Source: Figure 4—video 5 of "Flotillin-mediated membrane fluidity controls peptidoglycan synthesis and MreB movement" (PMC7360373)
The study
The authors study what flotillins (membrane proteins FloA and FloT) do in the rod-shaped bacterium Bacillus subtilis. They compare cells with and without flotillins in rich medium (LB), minimal medium, or LB plus benzyl alcohol, a chemical used to make membranes more fluid. They examine cell shape, cell wall synthesis, membrane fluidity and the cytoskeletal protein MreB.

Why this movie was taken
It is one of six movies of MreB in two strains and three growth conditions. Here the cells have both flotillins (strain 4070) and are growing exponentially in LB with 0.1% benzyl alcohol at 37°C. The single grey channel is mRFPruby-MreB, a red fluorescent fusion described as fully functional, made from a xylose-inducible promoter in cells lacking their native mreB. TIRF microscopy (561 nm laser) lights mainly the cell surface nearest the glass. One image per second over 30 s; played at 15 fps. The caption also gives a 2 s exposure, which does not fit that interval. No scale bar or clock is visible.

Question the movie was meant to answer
How does MreB behave over time in flotillin-containing cells grown in LB with benzyl alcohol?

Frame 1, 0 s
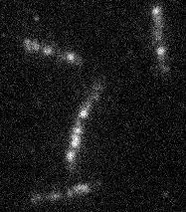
MreB, the bacterial actin homologue, polymerises into short filaments that bind the inner face of the plasma membrane. In *B. subtilis*, other work shows these filaments moving around the cell circumference, roughly perpendicular to the long axis, together with the enzymes that insert new peptidoglycan. Wall synthesis drives the movement, so patch speed serves as a readout of side-wall elongation. That machinery works in a membrane whose fluidity matters: lipid II and the synthases must move within it, and flotillins are thought to help keep it fluid. The experiment asks how MreB moves when benzyl alcohol fluidises the membrane of cells that, by the caption, have both flotillins. The same recording is also supplied as the flotillin-free benzyl alcohol movie, so the treatment is secure but the strain is not.

At the start, MreB is assembled into discrete patches on the glass-facing membrane of four rods or short chains. The central cell carries about four strong foci along its length, while its neighbours have fewer or more diffuse ones over a weaker haze, probably unassembled or out-of-focus MreB. The benzyl alcohol has therefore not dispersed MreB from the membrane. Each focus is probably one or several filaments too short to resolve, and uneven brightness may partly reflect how closely each cell lies to the glass. Whether patches are moving or stalled cannot be judged from one frame.

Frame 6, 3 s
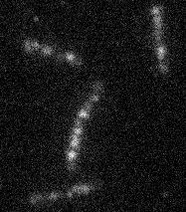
MreB patches keep their positions along each cell's length over these 3 s, but the amount at each site is already changing. The lasting positions fit filaments held at the membrane by local wall-synthesis complexes and argue against free diffusion along the cell, even with benzyl alcohol present. In the central cell, a new focus appears second from the upper pole, where its site gains about a quarter in signal, and the lower pole of the right-hand rod gains similarly. Bleaching cannot add signal, so filaments there have probably rotated into the TIRF layer or assembled. The clearest candidate for sideways motion is the patch nearest the central cell's lower pole, which shifts by about a tenth of the visible width, too little to tell one moving filament from an unequal change in two.

Meanwhile the large central patch and the one near the upper pole of the right-hand cell lose about a fifth to a quarter of their signal. Their filaments may be rotating out of the TIRF layer or disassembling, although bleaching probably contributes because signal falls in all four cells. Three seconds is too short to judge patch speed.

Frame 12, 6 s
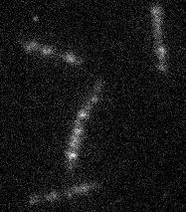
MreB stays in the same patches along each cell's length, so most filaments appear to remain bound at their membrane sites, now for 6 s under benzyl alcohol. What changes is how much MreB each site shows. In the central cell, the large patch above the lowest bright one keeps losing signal and blends into its surroundings, while the lowest patch stays bright and compact. The patch nearest the central cell in the left-hand rod also dims and spreads. Bleaching probably lowers the signal everywhere, but such uneven loss suggests some filaments are also leaving the TIRF layer around the cell's curve or coming apart. The frames cannot separate these.

Motion across the width remains weakly supported: the lowest patch shifts barely further, and the fading patch above it shows no consistent drift. With displacement so close to noise, slow circumferential movement and stalling both remain possible.

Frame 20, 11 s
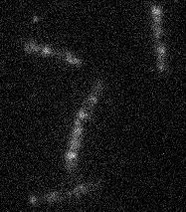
MreB continues to redistribute between sites rather than only fading. A compact focus sharpens at the far left end of the lowest rod, and the patch near the upper pole of the right-hand cell, which had faded earlier, becomes distinct again. Bleaching cannot add signal, so filaments there have probably rotated into the TIRF layer or assembled locally; each site gains roughly a fifth while its cell as a whole loses signal. In the left-hand rod, the patch nearest the central cell stretches toward the pole, where signal also rises, perhaps as one filament fades beside another.

In the central cell, the MreB between the two brightest patches evens out into a haze, while those two patches dim but hold their positions along the cell. The lowest broadens with little net shift across the width. In other *B. subtilis* work, MreB moves at about 37 nm/s and a track lasts about 8 s (PMC7468405), so one filament would be expected to move visibly or leave within this time. These two sites may therefore hold slow or paused filaments, or be refilled by successive ones. Untreated cells with both flotillins also keep foci this long while being reported to move at 93 nm/s, so persistence alone does not show stalling.

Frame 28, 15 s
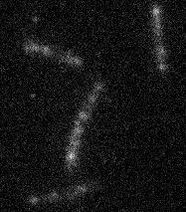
MreB keeps exchanging between membrane sites, and the gains and losses occur within the same cell. In the central cell, signal at the upper pole rises by about 60% while the neighbouring patch, second from that pole, dims only slightly and shifts across the width by about a tenth of the visible strip. No focus travels between the two, so the polar gain looks like a filament assembling or rotating into the TIRF layer rather than sliding along the cell. The left-hand rod dims at its bright middle patch but gains toward its outer end. In the right-hand rod, MreB strengthens at the lower pole by about a third while the patch just above holds its level. Bleaching or cell-wide defocus alone would not produce these differences.

The central cell's two brightest patches persist, and the lowest is compact again, so its earlier broadening was probably noise. Their persistence still suits slow or paused filaments, or repeated occupancy of one site. Local exchange is therefore better supported than directed circumferential motion, and benzyl alcohol has not abolished assembly.

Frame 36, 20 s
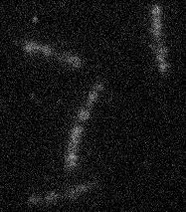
MreB patches near two cell ends shift across the cell's width, the direction in which wall synthesis would carry them. In the right-hand rod, the lower-pole focus keeps its strength while moving away from the other rods by about a seventh of the visible width. The central cell's patch second from the upper pole also stays at nearly constant strength and lies a little farther across the cell, on the side facing the left-hand rod. These small steps exceed the drift of the field, but successive filaments lighting neighbouring positions would look similar.

The lowest patch of the central cell, the steadiest so far, begins to dim at about 17 s and has lost nearly a third of its signal by 20 s, broadening as it does. A filament leaving the TIRF layer around the circumference would do this, but so would disassembly. The patch above mid-cell persists, now better separated from the MreB below it.

In the right-hand rod, the upper-pole patch dims while MreB builds a short way below it, and the focus at the left end of the lowest rod disperses. Under benzyl alcohol, MreB therefore still forms patches with different lifetimes, and slow circumferential movement is now a little better supported.

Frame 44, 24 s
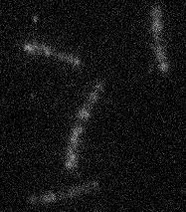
MreB continues to exchange between neighbouring membrane sites rather than travelling along the cell. In the central cell, the lowest patch loses its single peak while signal gradually builds just beside it, nearer the pole. By 24 s both positions are occupied, which looks more like a second filament assembling or rotating into the TIRF layer than one patch sliding poleward. The patch second from the upper pole, steady until 20 s, now loses about a quarter of its signal. It does so after edging across the width, as expected if a filament is turning out of view, although disassembly would also fit. The patch above mid-cell stays in place, still suggesting a slow or paused filament or repeated occupancy.

Other cells also redistribute MreB: it concentrates at the outer end of the left-hand rod, fades at the upper end of the right-hand rod, and brightens at the lowest rod's inner left patch by 24 s. These gains argue against bleaching alone. The right-hand rod's lower-pole focus moves slightly farther toward the same side. Under benzyl alcohol, long-lived and short-lived patches therefore coexist in one cell, but no focus crosses the full width.

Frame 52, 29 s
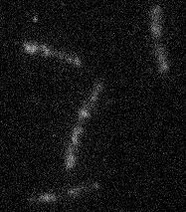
MreB concentrates into patches at several existing sites as signal between some of them falls, so patches are still being resupplied near the end of this half-minute under benzyl alcohol. In the left-hand rod, the outer-end patch grows brighter and broader, and the lowest rod's inner left patch gains about a third while MreB thins between it and the foci farther right. Bleaching cannot explain these gains; filaments have probably assembled there or rotated into the TIRF layer. In the central cell, the patch above mid-cell becomes more compact and regains about a tenth of its signal without moving along the cell, which favours refilling of the site over one filament that only fades.

The two positions near the central cell's lower pole are again one elongated patch, so the second filament inferred at 24 s is less certain. The right-hand rod's lower-pole focus now lies about a third of the visible width from its position at 8-11 s, the largest sideways displacement so far.

Across the movie, MreB shows persistent sites with local turnover and a few slow sideways shifts, but no complete crossing of the cell width. This movie alone cannot show whether benzyl alcohol changed patch speed.

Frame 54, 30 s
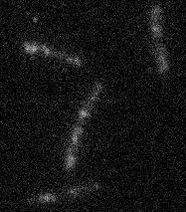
MreB did not visibly rearrange in this last second. The left-hand rod keeps its broad outer-end patch, and the central cell keeps its compact patch above mid-cell with no measurable step along or across the cell. The focus at the right-hand rod's lower pole looks more diffuse and the inner end of the left-hand rod slightly brighter, but changes this small over one second are within the flicker.

The outer-end patch's persistence suggests its recent gain was real, and patches still present at 30 s show that MreB remains organised at the membrane under benzyl alcohol. Even at the tens of nanometres per second known from other work, one second of movement would be hard to see here. Neighbouring images also appear to pool about 3 s of signal, so this interval cannot separate slow circumferential motion from stalling.

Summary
MreB polymerises on the inner face of the plasma membrane, where its filaments guide side-wall synthesis. In other *B. subtilis* work, peptidoglycan insertion drives these filaments around the circumference, so their motion reports wall growth. Here MreB stays in patches for 30 s despite benzyl alcohol, over a haze that may be unassembled or out-of-focus protein.

At 0 s, the central cell has about four strong foci. By 3 s, some sites fade while a new focus appears second from its upper pole. The rods lose about a quarter to a third of their signal by 11 s, probably partly by bleaching, and change much less afterwards. By 15 s, MreB has gained at the central cell's upper pole, at both poles of the right-hand rod and at the far left end of the lowest rod. By 24 s, the right-hand rod's upper-pole patch and the far-left focus have faded, and signal near the central cell's lower pole lies closer to the pole. At 30 s, MreB is strong at the left-hand rod's outer end and the lowest rod's inner left patch, while the central cell's patch above mid-cell remains in place. Filaments rotating into TIRF view or assembling could both produce the gains.

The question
The movie answers partly. In LB with benzyl alcohol, MreB remains patchy, and its patches differ in persistence. The central cell's patch above mid-cell holds its place from 0 to 30 s, whereas the right-hand rod's upper-pole patch dims by 6 s, returns by 15 s and is gone by 24 s. A few foci shift sideways: the right-hand rod's lower-pole focus moves about a third of the visible width between about 10 and 28 s. That fits slow circumferential motion or successive filaments. No patch crosses the full width, but this does not show stalling: the untreated flotillin-containing movie, reported at 93 nm/s, has foci that persist equally long. Neighbouring images seem to pool about 3 s, which would smear fast patches, so I give no speed. The same recording is also supplied as the flotillin-free benzyl alcohol movie, so it cannot be assigned to one strain, and it cannot show what flotillins changed.

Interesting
1. One central-cell site keeps MreB for 30 s while others turn over. It loses about half its signal by 22 s and then regains some, which favours refilling over a single stalled, fading filament. I am confident of the persistence, less so of the cause. Single-molecule tracking of sparsely labelled MreB, with a wall-synthesis inhibitor as a stalled control, would separate these.

2. MreB gathers close to cell ends: the right-hand rod's lower pole (15 and 24 s) and the left-hand rod's outer end (24 and 30 s). In other work poles are poor in MreB because filaments reorient and move out of them (PMC6504236), so this could reflect altered membrane preference, or simply side wall next to the pole. My confidence is low to moderate. A membrane dye and fluorescent D-amino acids, with and without benzyl alcohol, would test it.

3. MreB-poor gaps stay near the middle of the left-hand, right-hand and lowest rods almost throughout, and one opens in the central cell after about 20 s. Fixed gaps suit septa or boundaries between daughter cells better than transient depletion; confidence is moderate for the three lasting gaps and low for the central one. Imaging MreB with FtsZ and a membrane dye would test this.

